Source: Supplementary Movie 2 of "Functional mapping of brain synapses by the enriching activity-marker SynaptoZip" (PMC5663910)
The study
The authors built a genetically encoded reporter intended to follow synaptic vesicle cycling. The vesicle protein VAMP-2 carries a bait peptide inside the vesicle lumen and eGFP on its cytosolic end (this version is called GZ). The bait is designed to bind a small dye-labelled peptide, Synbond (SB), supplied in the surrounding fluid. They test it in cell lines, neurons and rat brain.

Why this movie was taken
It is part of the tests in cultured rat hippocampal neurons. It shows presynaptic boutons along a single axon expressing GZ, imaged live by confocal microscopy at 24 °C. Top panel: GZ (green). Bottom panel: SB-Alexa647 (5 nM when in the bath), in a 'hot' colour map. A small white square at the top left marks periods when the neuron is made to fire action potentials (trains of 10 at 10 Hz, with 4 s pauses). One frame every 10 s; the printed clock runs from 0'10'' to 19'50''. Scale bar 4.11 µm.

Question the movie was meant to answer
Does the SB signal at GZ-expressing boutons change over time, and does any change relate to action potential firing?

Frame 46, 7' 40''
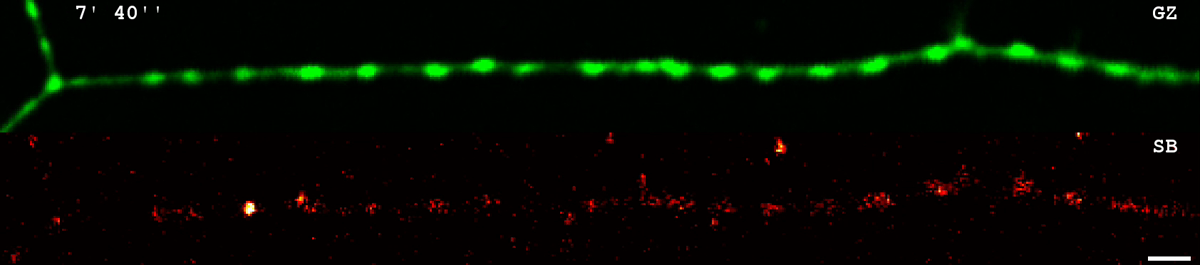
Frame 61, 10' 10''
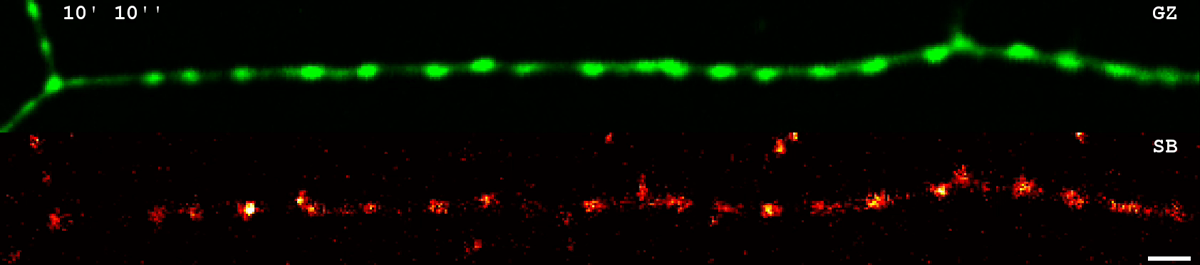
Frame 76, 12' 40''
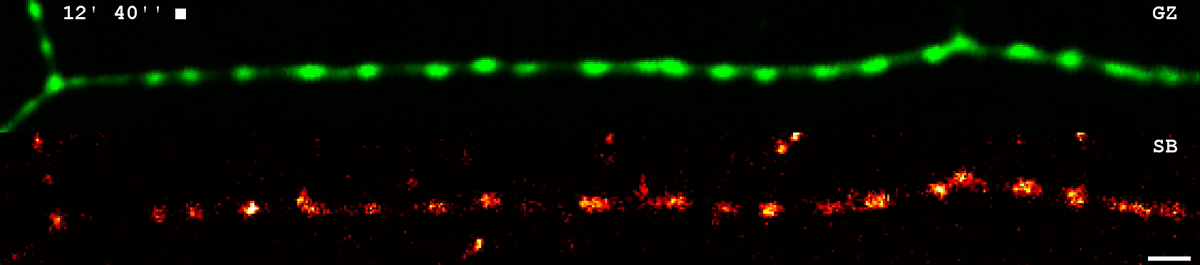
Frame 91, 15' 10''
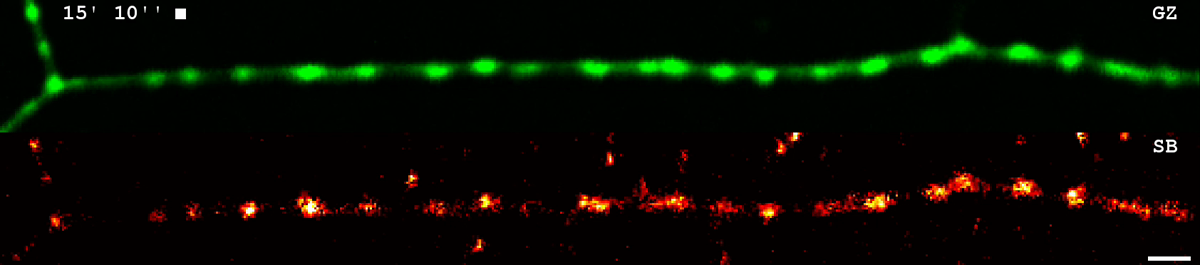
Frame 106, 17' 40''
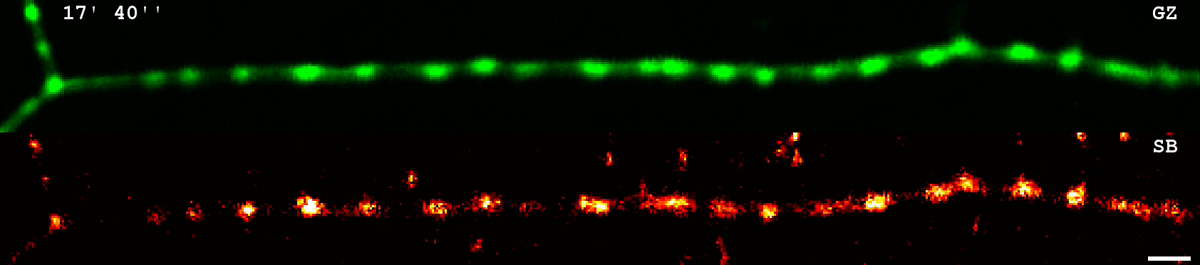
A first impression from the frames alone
SB loading surges after the trains stop, twice, then slows. Seen: boutons brighten strongly between 8'30'' and 10'10'' with no stimulation mark and change little from 10'50'' to 11'20''. They gain slowly in the second firing period, thicken again from about 16'30'' to 18', then level off. My notes measured both surges as faster than loading during firing, with GZ steady. Established: a vesicle reporter labelled at fusion would normally load mainly during or just after firing, and binding to a fixed surface pool should slow from its start. Inference: something delayed supplies accessible bait, such as slow surface residence and regathering, late or spontaneous fusion, or bait that binds poorly during firing. A further possibility is that Alexa647 is partly quenched or bound SB is reversibly lost while vesicles cycle, so net retention rises only at rest. Late dye mixing could explain the first surge but explains the second less well.

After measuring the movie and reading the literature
Post-firing surges probably reflect a timing mismatch
In this one movie the dye loads fastest about two minutes after each firing mark disappears, but the paper's own graph of the same experiment appears to place those loading steps about two minutes earlier relative to firing, so the delay may well be a time-alignment error and its cause is untested.

When a neuron fires, vesicles fuse, expose the bait and should capture Synbond. The first reader noted that loading is fastest after firing stops. In this one axon that is what the movie shows: 0.010 units/min late in firing 1, 0.022 after it, 0.004 at the plateau, 0.012 in firing 2, 0.026 after it, then nearly zero. It holds in 21 and 19 of 23 bouton regions, with peaks about 2 min after each mark vanishes. One measure disagrees: at a low threshold the second peak lies during firing (14.5 min). Six of six off-bouton spots stay flat in surge 2; in surge 1 one stays flat and two rise, so a gain effect is less well excluded there. Most axon pixels start at display zero, so rates are approximate.

The cause is untested. No timestamps, unstimulated neuron or release block is available, and the other two movies contain no comparable experiment.

The biological reading needs marks aligned with images. Fig 2e-f is the same experiment. Three of three mark edges equal Fig 2f bar edges minus 3.5 min, and eight landmarks in the dated Fig 2e panels give about 3.2-3.7 min. But the plotted curve's rate profile fits the movie best at 1.3 min (0.9-1.5), and is weakly anticorrelated near 3.5 min. Curve and pictures thus seem about 2 min out of step. Limits: curve and panels were read by eye, r is 0.68, plateau ratios differ, and fitting levels rather than rates does not pick out 1.3 min.

Which item is misplaced is inference. The curve's timing fits the text and the prompt uptake in Supplementary Fig 4. I put 60% on misregistration making most of the delay. Fig 2f also shows firing began five minutes before Synbond was added, so the first mark is roughly dye addition, and slow arrival can explain the slow first rise.

A real delay remains possible. Vesicle proteins can stay on the surface beyond 20 s or recluster over about 80 s, and at toad motor terminals dye inside the terminal rises after strong stimulation. But surface bait should bind small ligands within seconds, as nanobodies do, so late retrieval does not by itself predict a surge. Quenching during firing is disfavoured, since loading rises when firing restarts.

What remains is a probable timing inconsistency in one published experiment, plus a short tail already visible, but undiscussed, in Fig 2f.

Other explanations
Real slow handling after firing - surface residence, late retrieval, or bulk-endocytosis maturation (about 23%): for - 24 C, long drive, published retrieval slower than 20 s, reclustering over about 80 s, post-train maturation at toad motor terminals; best of the simple lag models uses a 1.83 min delay plus 5 min smoothing (R2 0.63; undelayed, unsmoothed marks fit with negative sign, R2 0.24). Against - surface bait should already bind SB, so late retrieval alone need not add signal; most of the lag goes on the paper's curve. Not tested: release or endocytosis block, quencher.
Slow SB arrival (about 7% as main cause of both; likely contributes to the slow first rise): for - SB entered during ongoing firing at Fig 2f 5.2 min, about movie 1.7 min, so the first mark is not the onset of firing. Against - cannot easily give the second surge.
Focus, gain or display (about 5%): for - GZ blur, black-level clipping, two of three usable off-bouton spots rising in surge 1, low-threshold peak at 14.5 min. Against - 6 of 6 spots flat in surge 2, no GZ step.
Quenching or reversible SB loss while cycling (about 3%): Against - loading rises, not falls, when firing 2 starts; HeLa SB not displaced by excess SB. Not directly tested.
Spontaneous or late release (about 2%): Against - loading collapses about 3 min into each rest; text calls spontaneous uptake low.

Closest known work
Nearest: PMC5663910 (source, opened): same experiment, same staircase, about 2 min earlier against firing. What is left is only the mismatch itself and an undiscussed tail. PMC3358275 (opened, passages): at toad neuromuscular junction, intraterminal FM1-43 rises after a 20 Hz, 10 min train ends; the closest published post-train rise, but membrane dye, another synapse, stronger drive. PMC4598626 (opened, passages): pHluorin vesicle proteins spread in seconds and recluster over about 80 s; no added ligand, shorter. PMC5959719 (opened, passages): about 40% of fusions retrieved slower than 20 s, also at 24 C; supports a tail, shows no surge. PMC6533288 (opened, passages): nanobodies label newly exposed pHluorin within seconds. PMC4117485, PMC4881416: search results only, not opened.

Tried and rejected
Gain step (6 of 6 spots flat in surge 2; weak test in surge 1, where 2 of 3 spots rose). Focus step (blur gradual). Saturation (under 2% of axon pixels). Frame smoothing (about 3 frames). Bright boutons alone (peaks unchanged without two brightest). GZ normalisation (best offset to Fig 2f still 1.0 min). No exactly repeated frames. Level fit to Fig 2f did not identify an offset. First landmark run had wrong coordinates and crashed; redone in a check. Fig 2e pixels were not available to scripts, so panel matching is by eye.

